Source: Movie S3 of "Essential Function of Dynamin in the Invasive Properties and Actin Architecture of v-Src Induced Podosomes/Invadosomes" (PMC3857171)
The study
The authors ask what the large GTPase dynamin does at invadosomes, actin-based adhesion structures that can degrade extracellular matrix. They use mouse embryonic fibroblasts expressing v-Src, a constitutively active Src kinase used to induce invadosomes, which can group into ring-shaped rosettes. They remove dynamin genetically, and in other experiments inactivate it with light.

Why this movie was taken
It compares living cells with and without dynamin 2. Left: SKO-v-Src cells, which lack dynamin 1 but keep dynamin 2. Right: DKO-v-Src cells, which lack both dynamin 1 and dynamin 2 after Cre recombinase delivery by adenovirus. Both express GFP-actin, shown in greyscale (brighter means more actin). The panels are small fields, side by side. Live widefield fluorescence imaging at 37°C; the stated rate is 0.066 Hz, about one frame every 15 s. No clock or scale bar is visible in the frames checked, and no scale is given.

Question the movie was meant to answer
How is actin organised in each of the two cell types, and how does that organisation change over time?

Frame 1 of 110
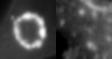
In the SKO-v-Src cell, which keeps dynamin 2, invadosomes have joined into a closed rosette: GFP-actin forms a continuous belt around an actin-poor centre. The belt is beaded, with a few denser stretches, so it is probably built from neighbouring actin-rich units fused side by side, though widefield blur hides single cores.

In other work, constitutively active Src phosphorylates scaffolds such as Tks5 and cortactin, which help N-WASP and Arp2/3 build branched actin against the ventral membrane. Those filaments turn over constantly, and rosettes typically widen by assembling actin on the outer side while losing it on the inner side. Dynamin 2 binds cortactin and curved membrane, so it could couple actin assembly to membrane remodelling as well as drive endocytosis.

The DKO-v-Src cell, lacking dynamins 1 and 2, shows no complete rosette in this field. Its actin lies in scattered puncta and short patches over a diffuse cytoplasmic signal, plus a curved band at the field's edge that could be a ruffle, a cell margin or part of a larger ring. Some actin therefore still concentrates locally without dynamin 2, but whether these puncta are invadosomes, endocytic sites or other structures is unclear. The movie will test whether they persist, turn over or organise into rings.

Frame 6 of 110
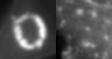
The SKO-v-Src rosette is remodelling its actin segment by segment while the ring as a whole holds together. Over about 75 s, the dense stretch at one end of the ring thins steadily to a faint strand, while the flanks stay dense or thicken and a new dense patch builds on the side opposite. Ring size barely changes, so this is redistribution rather than expansion. Neighbouring units are probably shifting their local balance between Arp2/3-driven assembly and filament disassembly; total GFP-actin cannot show whether filaments slide along the belt or turn over in place.

In the DKO-v-Src cell, most of the larger puncta persist near their starting positions. A faint one in mid-field becomes more distinct, and the elongated patch below it stretches into linked spots, but none build a ring here. Losing dynamins 1 and 2 therefore does not freeze actin at these sites. The curved band fades and recedes toward the field's edge, which fits a moving ruffle or margin, or part of a ring, without settling which.

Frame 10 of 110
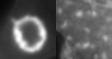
The SKO-v-Src rosette rebuilds its weakest segment while thinning a neighbouring one, so its units gain and lose actin reversibly within about a minute. The strand that had faded by the last note refills within about 30 s, the adjoining part of one flank dims, and the opposite flank becomes denser. The patch at the far end evens into a smoother belt. Local assembly and disassembly probably alternate around the ring, with neighbours preserving its continuity. The ring keeps its size; its small displacement may be drift, since nearby cell features appear to shift similarly.

In the DKO-v-Src cell, the main puncta again persist without joining into a ring. The linked spots change their relative intensity, and one near the cell margin becomes clearer, so these sites still exchange or rearrange actin. The curved band broadens into a diffuse sheet, which favours a ruffle or lamella over part of a rosette. The diffuse cytoplasmic signal also rises, but focus or cell thickness could explain that.

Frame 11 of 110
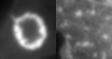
The SKO-v-Src rosette keeps shifting actin among its segments without opening or widening. In about 15 s, the lower arc joining the two flanks becomes denser, mostly toward one side, while the arc at the opposite end stays comparatively weak. The inner edge also turns slightly scalloped, with small actin bulges at the ends of the dense flank stretches. Individual units are probably gaining filaments at their own pace, though one interval cannot separate new assembly from filaments sliding inward. The whole ring moves together with the thin spike attached to it, so this is displacement, most likely drift, and not the asymmetric assembly that would make a rosette travel.

In the DKO-v-Src cell, the strongest puncta stay in place relative to one another and the linked spots remain a short row. The small mid-field punctum dims and the patch near the cell margin becomes more diffuse, which suggests weaker sites lose actin more readily, but focus could contribute. No ring forms.

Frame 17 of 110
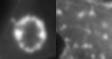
The SKO-v-Src rosette is losing actin along its recently filled lower arc while two flank sites condense, so that arc's dense stretch lasted only about a minute while both flanks have stayed dense since the first minutes. The lower arc thins first at its middle and on one side, then about 30 s later on the other, leaving a row of small beads that fits the idea of separate units within the belt. One flank's long dense stretch shortens into a compact spot as the opposite arc refills. Ring size and continuity hold, although the link between that spot and the refilled arc is now thin. Local disassembly probably frees subunits for assembly elsewhere, but filament sliding could also feed the compact spots.

In the DKO-v-Src cell, most puncta persist. One of the linked spots separates from its row, two large puncta draw slightly closer, and the mid-field punctum stretches into a streak with a faint thread. These sites therefore remodel without assembling a ring. The curved band sharpens again with darkness beyond it, supporting a cell margin or ruffle.

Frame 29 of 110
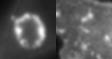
The SKO-v-Src rosette has drained actin from its lower arc until the belt nearly opens, the weakest continuity so far. The loss was not steady: one side of that arc briefly condensed within 30 s, then thinned as the opposite flank's compact spot lengthened into a dense stretch. The upper arc next to that flank had itself faded a little over a minute into the interval and refilled before the lower pole gave way, so two weak points opened in turn. Only a dim bridge now remains at the lower pole, probably where disassembly has outpaced Arp2/3-driven assembly. The other flank's spot stayed dense for all three minutes, so units differ in lifetime. The ring narrows only slightly, by about 4%.

In the DKO-v-Src cell, the two large puncta close their gap and join into a dumbbell, while the linked row condenses into one main spot as its outer members fade. Puncta without dynamins 1 and 2 can therefore associate, though no ring follows. A diffuse actin patch flares and weakens near the lower margin, where the cell edge advances slightly, fitting a brief lamellar protrusion or ruffle.

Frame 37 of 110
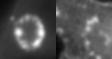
The SKO-v-Src rosette re-closes its weakest point while thinning elsewhere, so a nearly open belt is a recoverable state. The lower arc starts refilling within about 45 s, one side becoming a dense stretch and leaving only a shallow dip at the pole. Over the second minute the upper arc dims into beads and its link to the long-lived flank spot becomes faint. Assembly has probably shifted between neighbouring units at nearly constant ring size.

In the DKO-v-Src cell, the mid-field streak rounds up beneath the dumbbell within about 45 s, and the dumbbell fuses into a bar, making a short chain with faint links toward a lower punctum. Without dynamins 1 and 2, sites can thus align, but no closed ring forms. A bright punctum beside the chain stays compact for a minute, then spreads into a dim curved band, so my suggestion that weaker sites are the ones that lose actin was too simple. The lower margin's diffuse actin fades as its edge draws back slightly, fitting a transient protrusion.

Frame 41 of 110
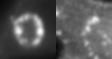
The SKO-v-Src rosette repairs the weak link beside its long-lived flank spot while drawing actin down at the lower arc, so the vulnerable segment has moved again. The upper-arc beads extend and merge into a continuous band within about 45 s, bulging outward into a corner near a satellite punctum that fades to a faint thread. Whether that punctum supplied actin is unclear. The opposite flank condenses into a compact spot within 30 s before its upper part refills, while both sides of the lower arc dim and the lower pole draws slightly inward. Local disassembly there has probably outpaced assembly.

In the DKO-v-Src cell, the chain's upper bar concentrates actin at one end, its middle punctum strengthens and its faint tail becomes clearer. The dim curved band beside it resolves into separate puncta, so its earlier spreading was not a lasting loss of actin. Without dynamins 1 and 2, actin sites still remodel and align within a minute, but here remain an open chain with scattered neighbours.

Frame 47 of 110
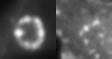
The SKO-v-Src rosette refills its lower arc while losing the link between its upper arc and the long-lived flank spot, so the ring trades one weak point for another. The lower arc is still faint for about 30 s, then gains actin over the next 45 s into a continuous band. Meanwhile the outward corner beside the flank spot disappears, the link there thins to almost nothing, and the spot rounds into a compact mass. This border also weakened a few minutes ago, so the spot probably holds or draws in actin while its neighbour disassembles. The opposite flank's spot spreads into a longer stretch. What appears to be the cell's dark outer margin now comes up close below the lower arc, so the rosette lies nearer the cell edge than at the start.

In the DKO-v-Src cell, the chain's tail briefly links to the lower punctum, making an open arc for 30–60 s. It then loosens: the upper bar parts from the middle punctum, which becomes more compact. Without dynamins 1 and 2, actin sites thus align into a curve that does not last or close here. Diffuse actin flares again at the lower margin as the edge advances, so this protrusion recurs.

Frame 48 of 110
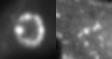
The SKO-v-Src rosette mostly holds its arrangement over these 15 s while evening out its refilled lower arc. The beads there blend into a smoother belt, and the upper shoulder of the opposite flank loses some actin, leaving that flank's mid-stretch as its densest site. The long-lived flank spot stays compact and its link to the upper arc stays almost absent, so this weak point outlasts a single frame. Neighbouring units in the lower arc have probably reached similar actin levels, though slight defocus could also smooth the beads. The whole ring shifts without widening, which fits drift better than directed travel.

In the DKO-v-Src cell, the upper bar remains separate from the middle punctum, and the short tail now points further away from the lower punctum, so the open arc continues to loosen. Several weaker puncta dim slightly. The field shifts as a unit, so the apparent change at the cell's margins cannot be read as retraction.

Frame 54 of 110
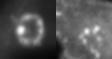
The SKO-v-Src rosette keeps actin in its long-lived flank spot while the rest of the belt thins, producing the strongest imbalance between the two flanks so far. The spot stretches toward the lower arc for about 30 s, then rounds up. Meanwhile the opposite flank breaks into weaker beads and the lower arc dims until a shallow gap opens near its pole. Measured against the surrounding cell signal, these arcs lose about a quarter to a third of their actin while the spot is unchanged. Disassembly has probably overtaken assembly in most units but not in the spot; bleaching would have dimmed them all together. The upper arc evens out, its link to the spot still faint, and a thin outward thread becomes clearer there. The ring also narrows by several per cent, leaving its centreline nearly a fifth smaller in diameter than at the start, and the lower arc now lies against what appears to be the cell margin.

In the DKO-v-Src cell, the lower punctum elongates and joins the chain's tail within about 45 s, making a hook that persists, so the loosening I described has reversed. Two puncta further down fuse into a streak, and the diffuse actin at the lower margin fades. Without dynamins 1 and 2, neighbouring sites can repeatedly link into a curve, but gaps remain and no continuous belt forms.

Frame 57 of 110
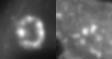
The SKO-v-Src rosette evens out mainly because its long-lived flank spot gives up actin. Over 45 s the spot loses about a third of its signal relative to the surrounding cell. The opposite flank condenses into two dense beads and gains slightly, while the lower and upper arcs look stronger but do not gain relative to the cell signal; the display follows the densest site, so a weaker spot makes everything else look brighter. The lower pole's gap fills as its actin spreads more evenly, and the upper arc resolves into separate beads. The spot's link to the lower arc thins, leaving it nearly isolated at both ends. Local disassembly has probably overtaken assembly in the spot; whether its subunits feed the opposite flank cannot be seen. Ring size holds.

In the DKO-v-Src cell, the hook opens within about 30 s, so the join I called persistent lasted only briefly. Its tail extends away from the lower punctum toward the cell margin, the lower punctum rounds up, and the upper bar draws closer to the middle punctum. Without dynamins 1 and 2, these sites still move and rearrange, but their links break again before a ring can close.

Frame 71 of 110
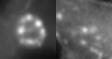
The SKO-v-Src rosette breaks its smooth flank into separate dense units while keeping its ring form, the clearest sign so far that the belt is modular. Over about three and a half minutes, the flank opposite the long-lived spot first loses actin from its lower end, then its upper site condenses into a spot as dense as the long-lived one. The long-lived spot is not steady either: it dims below the opposite flank within about 45 s, regains its density over the next 30 s or so, and weakens again near the end. The upper arc dims mid-interval and regains a compact bead only at the end. Units probably assemble and disassemble on their own schedules. In the last 45 s or so a faint actin strand appears across the actin-poor centre from the long-lived spot; it could be new filaments or an overlying fibre coming into focus.

In the DKO-v-Src cell, the upper bar rejoins the middle punctum, then spreads and fades while that punctum stays compact. The chain's tail almost disappears, so the open curve is lost. The lower punctum and streak persist, and marginal diffuse actin flares and fades again. Without dynamins 1 and 2, local actin sites still turn over, but their alignment is not maintained here.

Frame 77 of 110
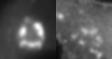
The SKO-v-Src rosette loses most of its upper arc and opens there, a break about as wide as earlier ones but on the side that had held until now. The arc's bead and its link to the long-lived flank spot persist for about 30 s, then fade over the next minute to a faint remnant. The two dense units on the opposite flank meanwhile strengthen and merge into one band, and the lower arc evens out. Disassembly has probably overtaken Arp2/3-driven assembly in the upper units, with neighbours perhaps capturing the freed subunits. The flanks also draw closer and the ring narrows by roughly 5–10%, a faster step in a gradual contraction. The strand across the centre loses its outline within about 30 s, but the centre keeps more diffuse signal than it had a few minutes ago.

In the DKO-v-Src cell, the middle punctum spreads and weakens as the upper bar beside it condenses. The chain's tail returns as a distinct punctum within about a minute, so the alignment I called lost partly recovers. A neighbouring punctum extends into a short curve. Without dynamins 1 and 2, the sites loosely outline an arc, but wide gaps remain and no belt forms.

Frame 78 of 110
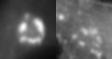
The SKO-v-Src rosette stays open at its upper arc, so the break outlasts a single frame, but the remaining belt neither collapses nor contracts further in these 15 s. The flanks, lower arc and faint upper remnant all shift together with unchanged spacing, which fits stage or cell drift better than travel driven by asymmetric assembly. Within the belt, the opposite flank's two dense units blend into one smoother band, while a dip deepens between the lower arc's end bead and its middle. Units probably keep adjusting their actin individually, and the dense flanks seem able to hold their positions without a continuous upper link.

In the DKO-v-Src cell, the main puncta keep their arrangement. The link between the upper bar and the middle punctum weakens, and the short curve beside them begins to resolve into two spots. Several puncta look crisper at once, so focus may contribute. Without dynamins 1 and 2, the loose arc persists but moves no closer to a belt.

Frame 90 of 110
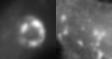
The SKO-v-Src rosette re-closes its upper break while losing actin below the long-lived flank spot, so this opening too is recoverable. For about 30–45 s a diffuse actin patch first appears in the centre beside that spot, then fades as the centre clears; it could be filaments crossing the ring or actin above it. Over the first 90 s the upper remnant spreads into a faint arc reaching the opposite flank, while the lower arc thins and its end bead fades. That flank's density first shifts downward; its upper end then condenses over the last minute as its lower part extends into the lower arc. The belt becomes rounder as its long axis shortens by about a tenth, and the long-lived spot finally narrows and dims. Local assembly has probably resumed at the old gap, though filament sliding along the flank could contribute.

In the DKO-v-Src cell, the bar, short curve and lower streak join within about 90 s into a nearly continuous open arc, so actin sites without dynamins 1 and 2 can briefly form a partial belt. This revises my emphasis on wide gaps. The arc then shortens into a branched cluster as its inner end fades. A separate punctum moves toward others near the cell edge, but no ring closes.

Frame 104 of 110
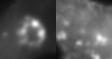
The SKO-v-Src rosette dissolves its long-lived flank spot and rebuilds that flank, so even its most persistent unit turns over. The spot dims and spreads into a diffuse streak over about two minutes, then actin recondenses lower and further outward within about 45 s. The opposite flank's band splits into two dense units that then persist, while the lower arc loses its bead within 75 s and, after a partial return, ends faint. A small bead appears outside the upper arc and becomes linked to the rebuilt flank, giving the ring a peaked outline. Disassembly and new assembly have probably shifted this flank's position, although filament sliding could also contribute. About two minutes in, a separate actin punctum also becomes distinct in the cell beyond this flank and stays apart from the ring, so isolated actin sites are not unique to cells without dynamin 2.

In the DKO-v-Src cell, the branched cluster condenses into a compact pair, briefly regaining a thread to the lower streak before it breaks. Two puncta near the cell margin draw together as the punctum above them fades. Without dynamins 1 and 2, actin sites still merge and remodel, but here they return to isolated clusters, and the partial belt does not re-form.

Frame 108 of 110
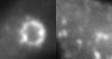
The SKO-v-Src rosette restores a nearly continuous belt within about a minute, showing that its units can regain actin together after prolonged thinning. The lower arc fills progressively from the side of the opposite flank, while a diffuse patch at the base of the rebuilt flank links up and condenses into a new dense spot, fastest in the last 30 s. The opposite flank's upper unit elongates and then spreads into the upper arc, as its lower unit stays dense. Renewed Arp2/3-driven assembly probably fills the weak segments, perhaps with subunits or filaments from that unit. The surrounding signal also rises at the end, so display scaling may exaggerate the gain. The outline becomes rounder without clear expansion.

In the DKO-v-Src cell, the compact pair loosens into a bar with a short side branch, and the lower streak becomes a compact oval. The puncta near the cell margin resolve into two again, so their earlier approach was not a lasting merger. Without dynamins 1 and 2, local actin still remodels, but no belt forms.

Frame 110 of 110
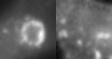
The SKO-v-Src rosette ends the movie still trading actin between its flanks. The dense spot that had just formed on the rebuilt flank fades over 30 s, so that gain was brief, and the flank's outward bulge smooths away. The opposite flank's two units merge within 15 s into one long dense stretch, whose lower end then dims. The lower arc separates into a bead with faint links, while the upper arc remains continuous. Local disassembly has probably overtaken assembly on the rebuilt flank; actin need not pass directly to the other side. The ring has turned over every segment while slowly contracting, and is now about a quarter narrower across its outer edge than at the start.

In the DKO-v-Src cell, the bar loses its side branch and straightens into two fused lobes, and the pair near the cell margin blends into a small arch. Without dynamins 1 and 2, actin sites thus remain dynamic and can associate, but this field never shows a closed ring. That suggests dynamin 2 supports rosette organisation more than local actin accumulation, although one field per genotype cannot establish this.

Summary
Over about 27 minutes, the dynamin 2-containing SKO-v-Src cell kept a rosette whose segments gained and lost actin on separate schedules. Each probably balances Arp2/3-driven assembly against disassembly, although filament sliding could contribute. The lower arc nearly opened by about 7 min (frame 29) and then refilled. A flank spot stayed dense from about 4 to 22 min, with short dips near 15 and 17 min, before dissolving. The upper arc nearly broke at about 19 min (frames 77–78) and closed again by 22 min (frame 90). Diffuse actin crossed the actin-poor centre at about 17 and 20 min. The ring also contracted gradually after the first minutes, along both axes: its outer diameter fell by about a quarter and the centreline of its belt by about a third.

In the DKO-v-Src cell, lacking dynamins 1 and 2, actin formed scattered puncta and short bars that persisted, merged and separated. They aligned into open curves at about 10–14 min and a partial arc at 19–22 min, then returned to isolated clusters. Fewer distinct sites remained late in the movie, mainly because dim ones were lost, which fading or focus could also cause. No ring closed.

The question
With dynamin 2, actin is organised as a beaded belt around an actin-poor centre (frame 1). It redistributes within a minute or so, and its gaps are repaired (frames 29, 48, 78, 110). Without dynamins 1 and 2, actin is organised as dispersed puncta and short chains, which also remodel within minutes but lose their alignment (frames 29, 48, 78, 110).

The movie shows the contrast clearly in these two fields but answers the question only partly. It has one field per genotype, begins with the rosette already formed, and has no marker to identify DKO puncta as invadosomes. The SKO cell also forms an isolated punctum late on. The SKO display appears scaled to its densest site in every frame, so it reports how actin is shared along the belt, not the total amount. Dynamin 2's direct role in holding units together therefore remains an inference.

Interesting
The rosette survives deep local breaks. Neighbouring units, or a scaffold or adhesion not visible here, may preserve its outline while actin is nearly absent. I am confident of the recovery, less so of the cause. Imaging Tks5, cortactin or integrin with actin during gaps would test whether a template remains.

The rosette contracts from all sides, whereas a cortactin-labelled rosette in the same paper's Movie S10 widens and then levels off. What looks like the cell margin comes up against the lower arc by about 13 min, so limited space, inward assembly bias, approaching disassembly or myosin tension could each contribute. In other Src-transformed fibroblasts, rosettes that disassembled did so at a smaller size than those that split, and a myosin inhibitor left rosettes small, so myosin does not simply shrink them [PMC5765046]. I am confident of the contraction and unsure of the mechanism. Tracking many rosettes at known distances from the cell edge, with and without myosin inhibition, and photobleaching segments would help.

DKO puncta align into transient arcs (frames 42–45, 78, 84–90). Clustering may not need dynamins 1 or 2, whereas stabilising links might; chance proximity is also possible. Confidence is low. Comparing alignments with randomised positions, then re-expressing dynamin 2 or a GTPase-deficient mutant, would test this.

